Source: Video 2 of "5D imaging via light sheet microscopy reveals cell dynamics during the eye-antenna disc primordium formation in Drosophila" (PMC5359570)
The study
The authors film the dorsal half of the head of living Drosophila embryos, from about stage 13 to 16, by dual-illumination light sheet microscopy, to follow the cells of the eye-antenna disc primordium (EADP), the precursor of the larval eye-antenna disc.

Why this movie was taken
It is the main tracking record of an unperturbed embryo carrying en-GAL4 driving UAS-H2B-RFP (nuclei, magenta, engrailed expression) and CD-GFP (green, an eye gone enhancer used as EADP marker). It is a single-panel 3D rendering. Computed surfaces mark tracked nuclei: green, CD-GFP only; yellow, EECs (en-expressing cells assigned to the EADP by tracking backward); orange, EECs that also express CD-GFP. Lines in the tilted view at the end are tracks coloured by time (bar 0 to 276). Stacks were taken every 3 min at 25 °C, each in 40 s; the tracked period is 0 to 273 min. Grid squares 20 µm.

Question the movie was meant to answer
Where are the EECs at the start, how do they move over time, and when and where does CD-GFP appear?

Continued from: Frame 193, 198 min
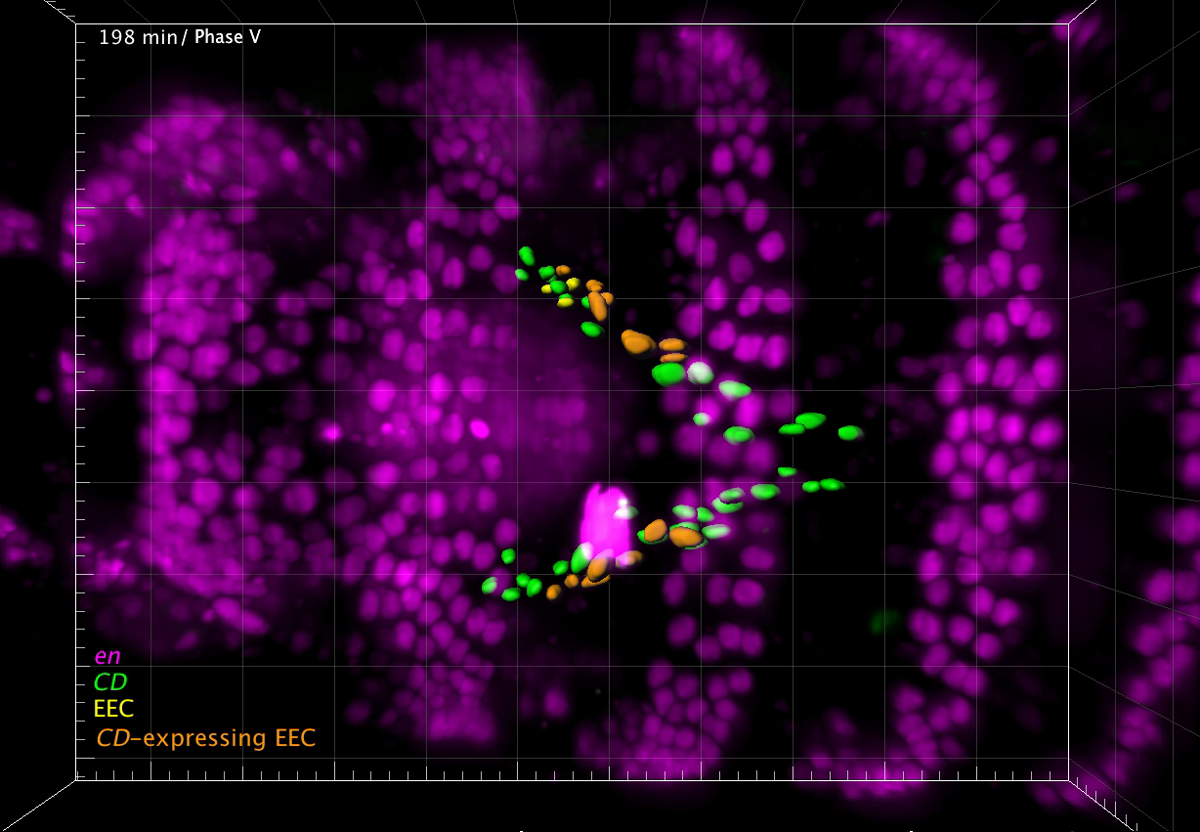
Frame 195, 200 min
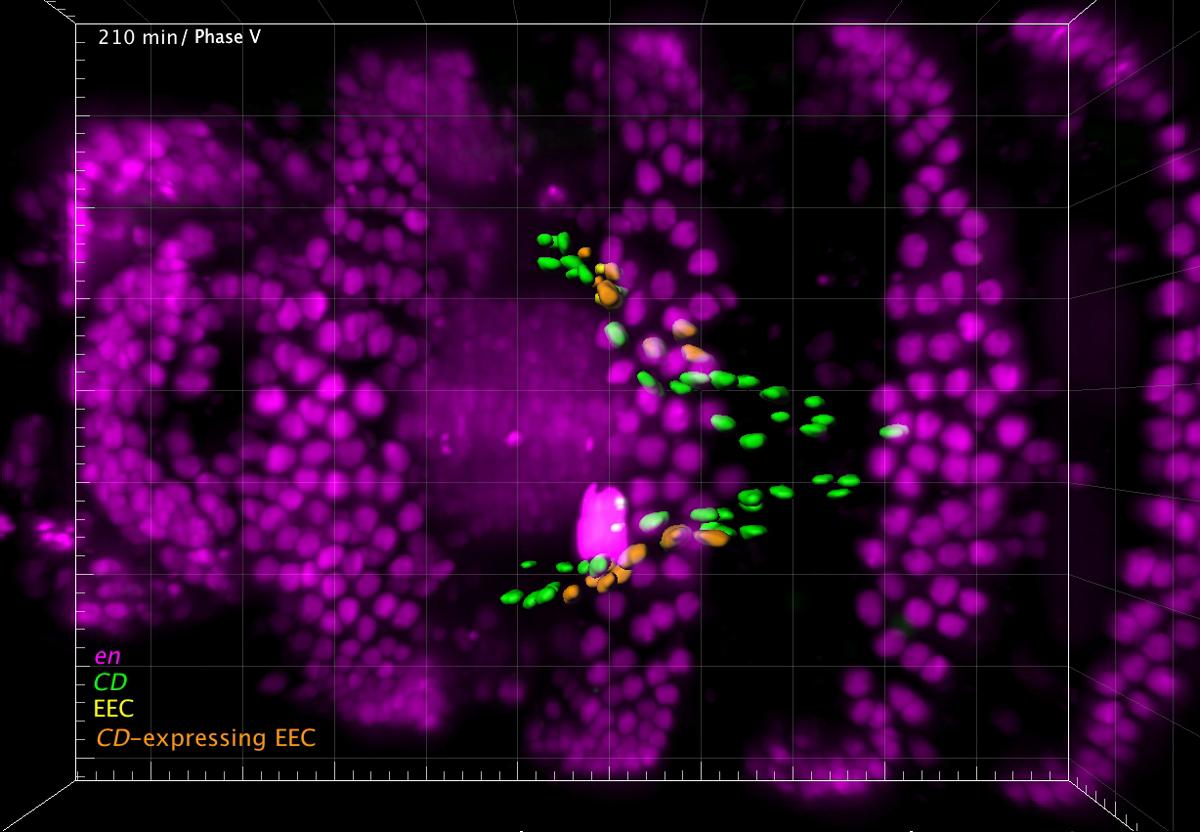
The surface epithelium keeps sliding forward over the invaginated primordium, now faster in front than behind, while the primordium creeps slowly backward. From 198 to 210 min on the movie clock, T1 advances about 25 µm at the midline, T2 about 17 µm and T3 about 12 µm. The T1–T2 interval therefore lengthens, so this tissue is probably being stretched. The dorsal ridge gains only about 12 µm and bows into a crescent as T1 closes on it, consistent with the fold nearing the front of the head and slowing.

Most followable cells in both primordia shift about 3–6 µm posteriorly, slower than before, while the large RFP body barely moves. The arms keep their V without joining. As T2 moves off, the rear cells emerge with clear CD-only marking, supporting the view that their pale tint came from overlap.

On one side, more CD-only cells are marked in the posterior arm, bringing the groups near parity, and only one or two CD-negative EECs remain. Some additions may be newly resolved cells; no division is evident.

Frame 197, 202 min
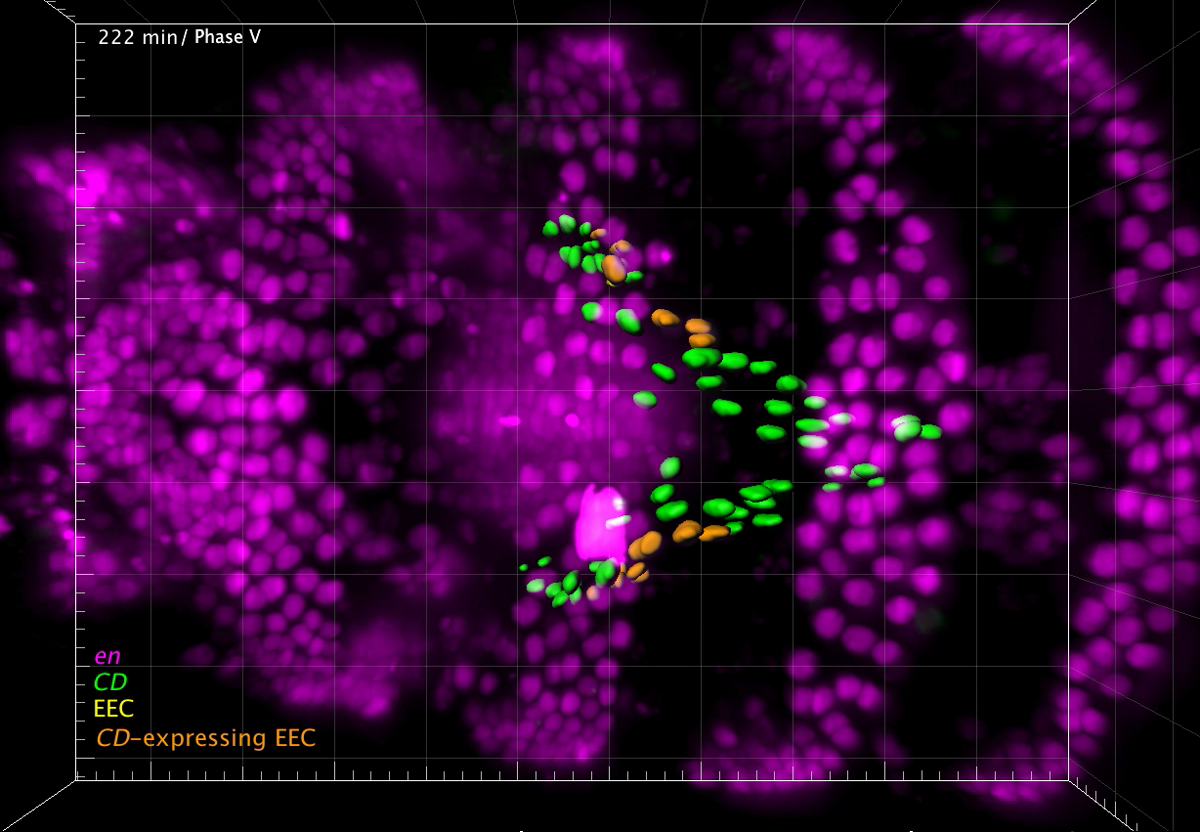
The surface epithelium now piles up at the front of the head: T1 closes onto the nearly stalled dorsal ridge, while the primordium beneath keeps lengthening backward. From 210 to 222 min on the movie clock, T1 advances about 18 µm, T2 and T3 about 15 µm each, so the earlier T1–T2 stretching has mostly stopped. The gap inside the ridge's crescent disappears, consistent with the fold nearing the end of its travel.

The front cells of both primordia move about 2–5 µm posteriorly, the large RFP body holds still, and CD-only cells at the rear reach beneath the approaching T3. The arms run closely alongside the midline but do not join.

CD-only cells are also newly marked nearer the front, on the midline-facing side of each arm. They could be late-expressing or newly resolved; division is not evident. Nearly every visible EEC is CD-positive, with at most one unconverted cell partly hidden, so the two reporters' overlap is almost complete among EECs.

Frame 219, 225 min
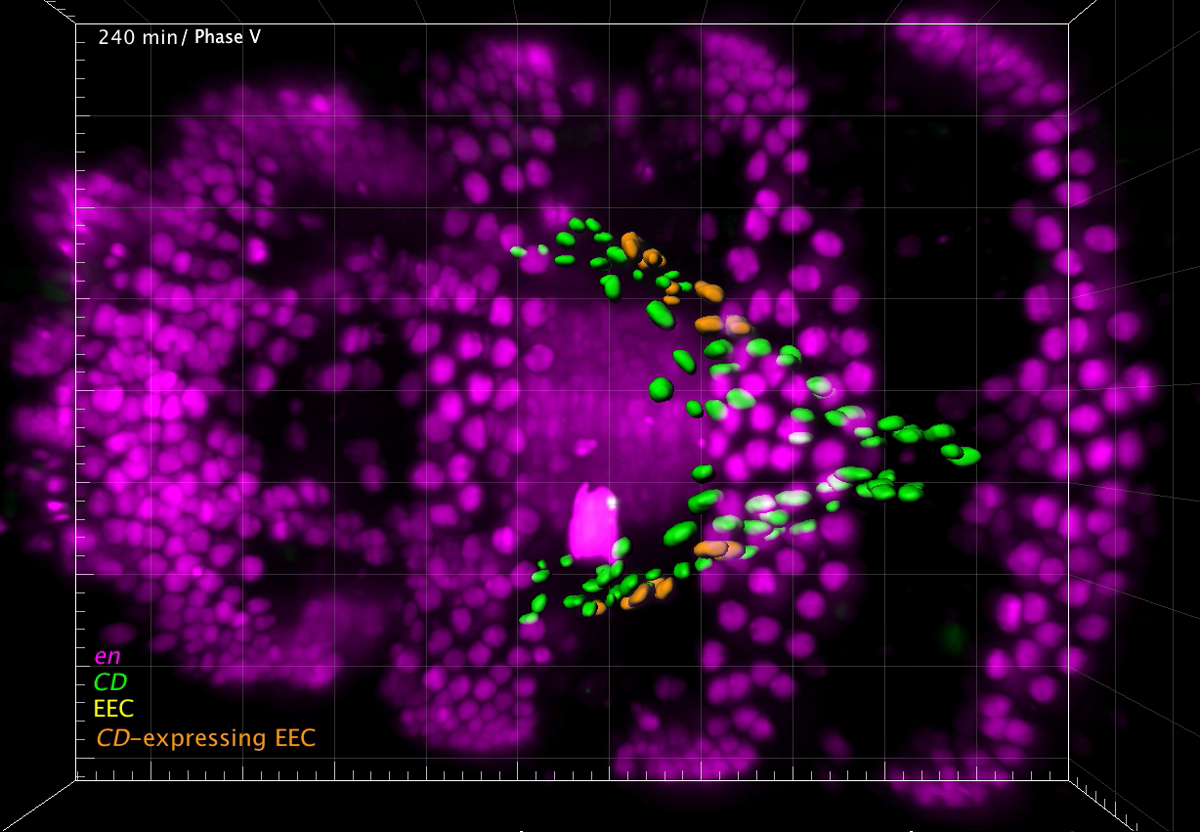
Every tracked EEC has now switched on the *eye gone* enhancer. From 222 to 240 min on the movie clock, with a pause at 234, the authors mark all EECs as CD-GFP-positive and no unconverted nucleus remains. Conversion thus spans 78 to 234 min, finishing well after invagination, so it was gradual and neither triggered nor completed by folding inward. Reporter lag still blurs exact timing.

The primordium keeps extending backward beneath the trunk epithelium. Its posterior tips lie about 8 µm farther back, and the EECs shift roughly 2–8 µm the same way, while the large RFP body barely moves. Some tip extension may come from newly marked CD-only cells. T2 and T3 advance about 20 µm, but T1 only about 15, narrowing the T1–T2 gap: the slowing at the front probably now reaches T1.

T3 covers the rear halves of both arms, whose tips emerge behind it with clear CD-only marking. The arms remain about 8 µm apart, still unjoined.

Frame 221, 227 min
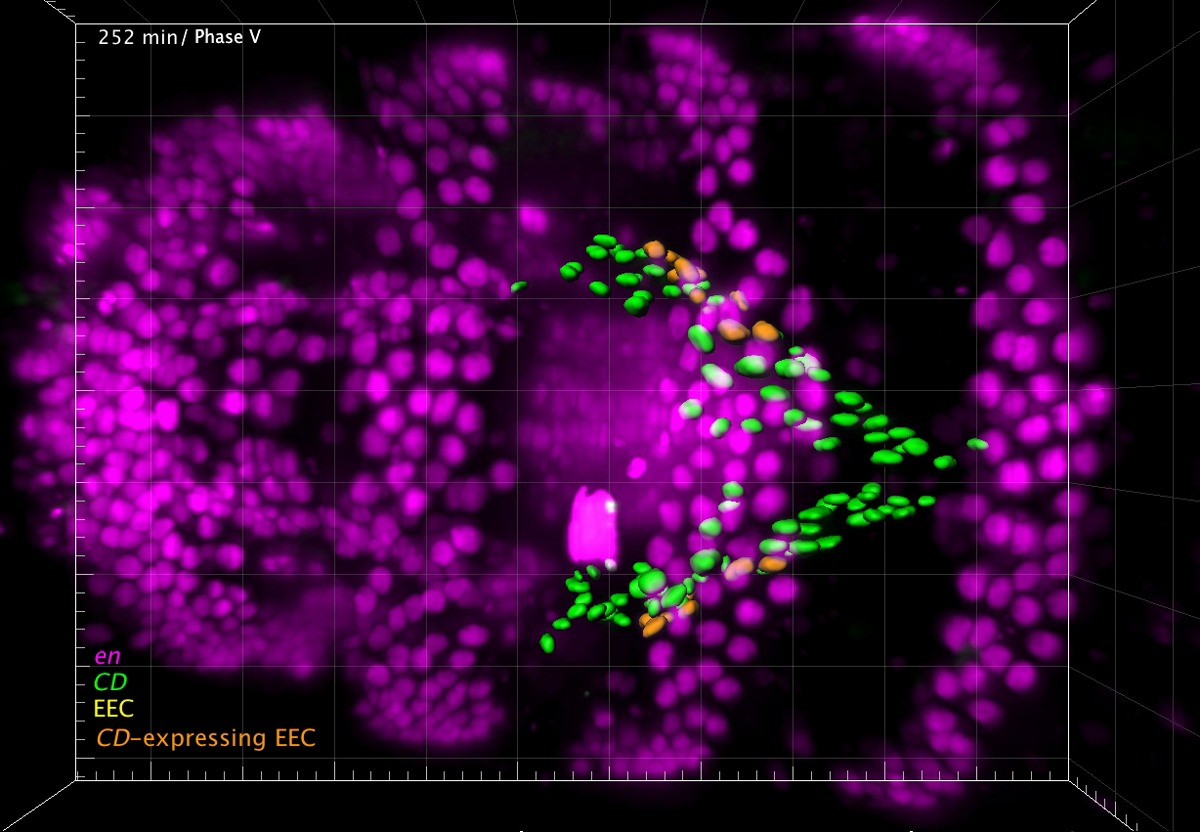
The primordium stops lengthening, and its cells begin to crowd toward the rear while the trunk epithelium keeps closing over it. From 240 to 252 min on the movie clock, the EECs move about 5–8 µm posteriorly and most front CD-only cells shift the same way, but the rear tips gain at most about 3 µm and a lone front cell on one side hardly moves. The large RFP body stays nearly still, so drift does not explain this. The cells ahead are probably being carried back with the deepening dorsal pouch, while the tips meet resistance; a change in depth could also alter arm length in projection.

T3 and the next stripe, presumably A1, advance about 10 µm, and T2's leading edge roughly 12–15 µm. T1's rear margin hardly advances, and the T1–T2 interval narrows further, supporting the view that tissue is crowding against a stalled front.

T3 now overlies the EECs and exposes the rear arms, still purely CD-only, as A1 nears their tips. The arms remain about 8 µm apart.

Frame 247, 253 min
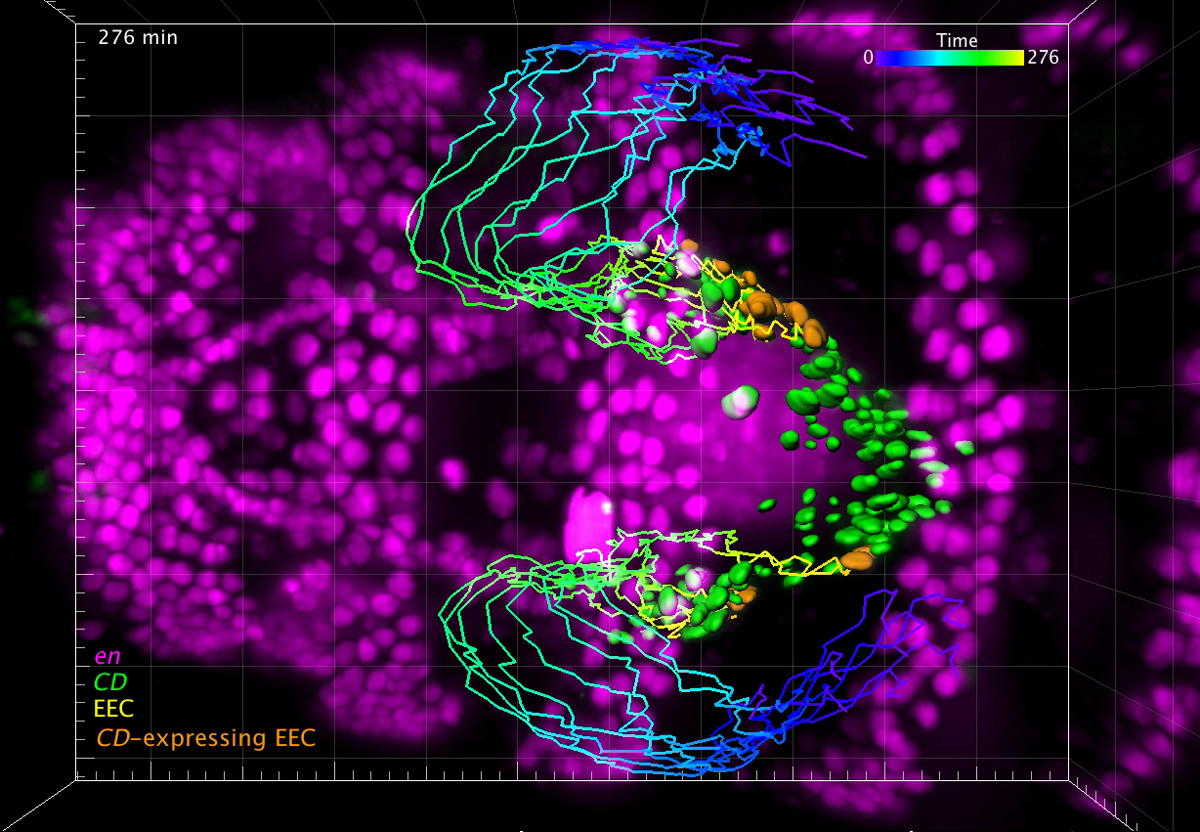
The two halves of the primordium meet behind the head, turning the V into an almost continuous arc. From 252 to 276 min on the movie clock, which the authors mark as the last trackable point, EECs move about 10 µm posteriorly on one side and up to 20 µm on the other. The front CD-only cells follow by about 13–15 µm. The rear tips hold still while more CD-only cells crowd the midline, closing the former 8 µm gap, at least in projection. T3 and A1 advance about 18 µm the opposite way, and the large RFP body stays put. The deepening dorsal pouch probably pushes cells back against fixed tips; added cells may be newly resolved or expressing.

The tracks summarise the EECs' route: forward on the flanks, inward at the front, then back beneath the trunk epithelium. The hooks have similar shapes, but one group starts much nearer the midline and first bows outward, which fits the early embryo roll suspected before.

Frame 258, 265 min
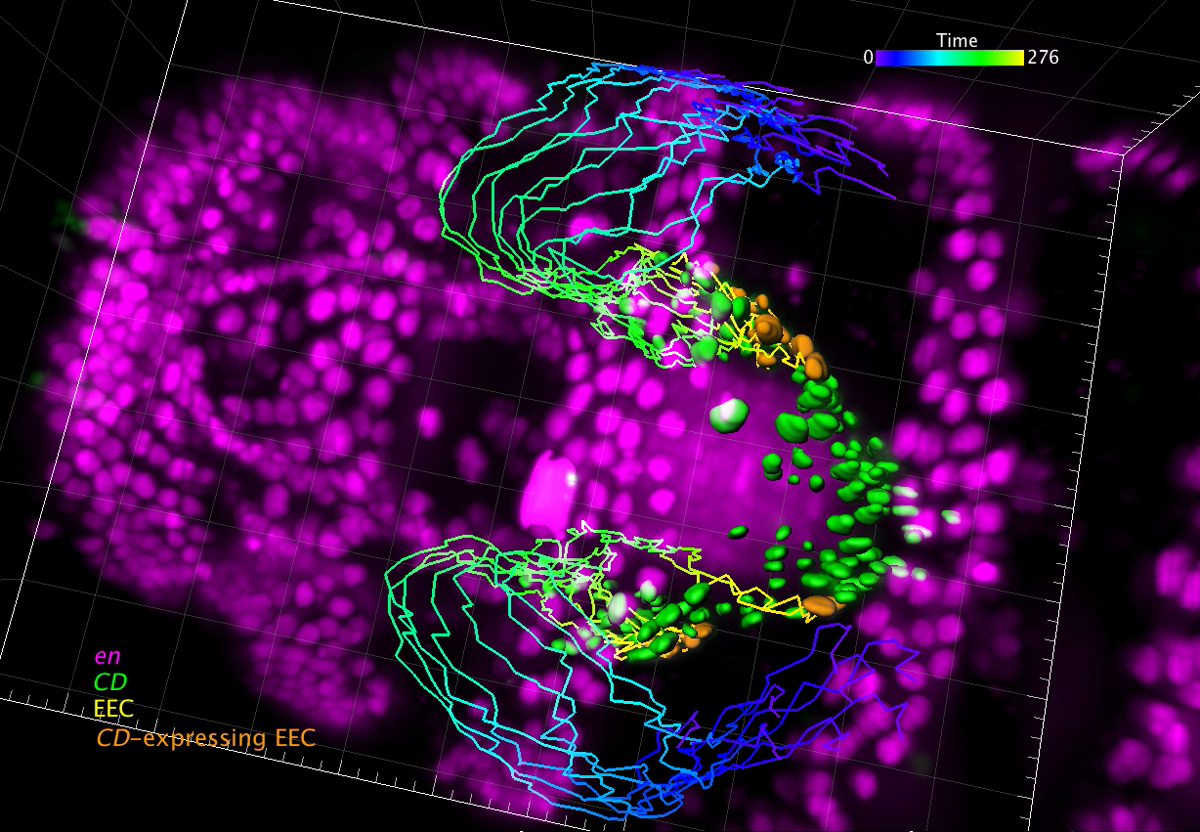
The cells do not advance in this interval: the embryo stays at 276 min while the view turns and tilts, and nuclei, tracks and the large RFP body turn together. The bigger displacement of one group is therefore not migration, and the two arms still appear joined.

The tracks show that EECs travelled largely as coherent neighbourhoods. On both sides, outer and inner paths stay mostly nested through the forward and inward turn, suggesting that the cells were carried in a shared tissue sheet. They then bunch and cross in the backward leg, where compaction, folding, projection and tracking error could all contribute. This turn shows too little parallax to settle their depth.

One correction: embryo roll alone does not fit the early paths, because several tracks in the other group also begin with a slight outward slant; tissue spreading or changing orientation may add to it.

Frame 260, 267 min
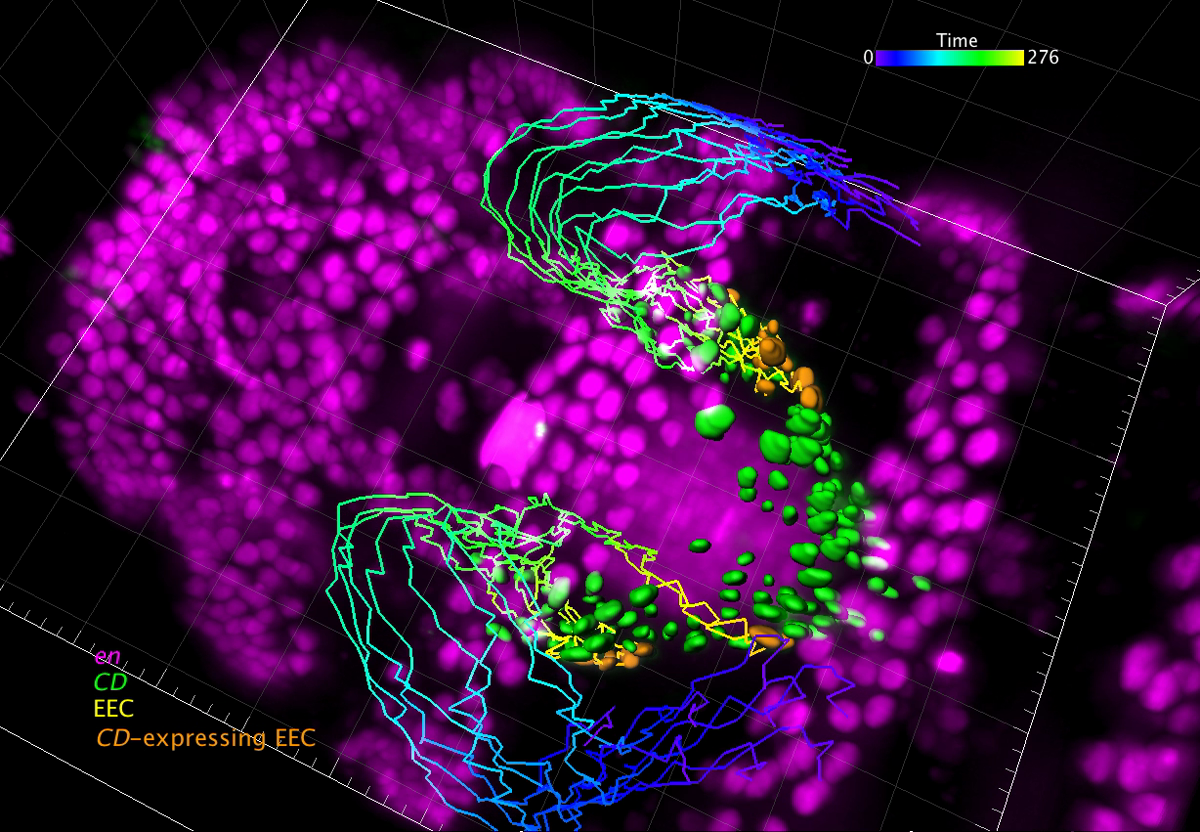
The cells themselves have not changed: the embryo is still held at 276 min, and only the viewing angle moves. The steeper tilt now supplies some of the depth evidence missing before. Several CD-only cells at the rear tips and one large one between the arms lose part of their pale tint as overlying H2B-RFP nuclei shift relative to them, while the cells keep their neighbours. The two populations therefore probably lie at different depths, with the primordium beneath the trunk epithelium, and the tint is overlap rather than *engrailed* expression. This revises the last note's view that depth could not be judged.

The arms still form a nearly continuous arc, so their apparent meeting survives this modest change of view, though contact is not proven.

On one side, two intertwined tracks run back to a marked position well behind the other EECs. Neighbourhoods thus seem to stretch unevenly in the backward leg, perhaps because the extending pouch carries some cells farther than others.

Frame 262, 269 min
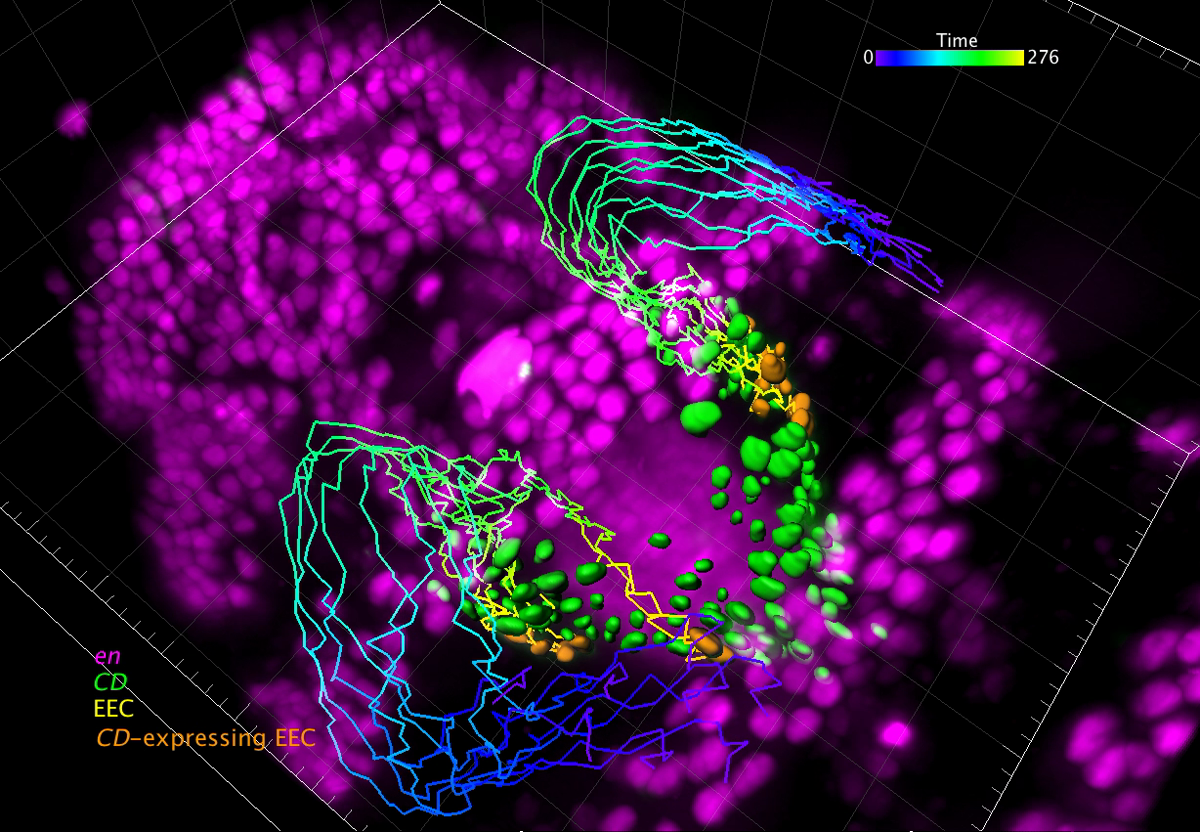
The cells do not move: the embryo is still held at 276 min, and only the view turns and tilts further, but the new angle adds information about the EECs' route. In one group, the earliest track segments shift across the rear EECs although no cell has moved, so those start points and end points probably lie at different depths. That fits cells that began in the surface ectoderm and were carried inside by head involution, although this projection does not measure the depth directly.

CD-only cells near the rear midline become paler again as H2B-RFP nuclei line up with them, while others at the front change differently. This further supports overlap rather than *engrailed* expression. The two arms still form a nearly continuous arc.

Most EECs sit in small clusters along the outer edge of the arc, and the rearmost EECs on one side remain a separate subset. This is not strict sorting: another track record from the study follows two CD-only cells that cross the EEC cluster region, so EECs and CD-only cells do mix to some extent.

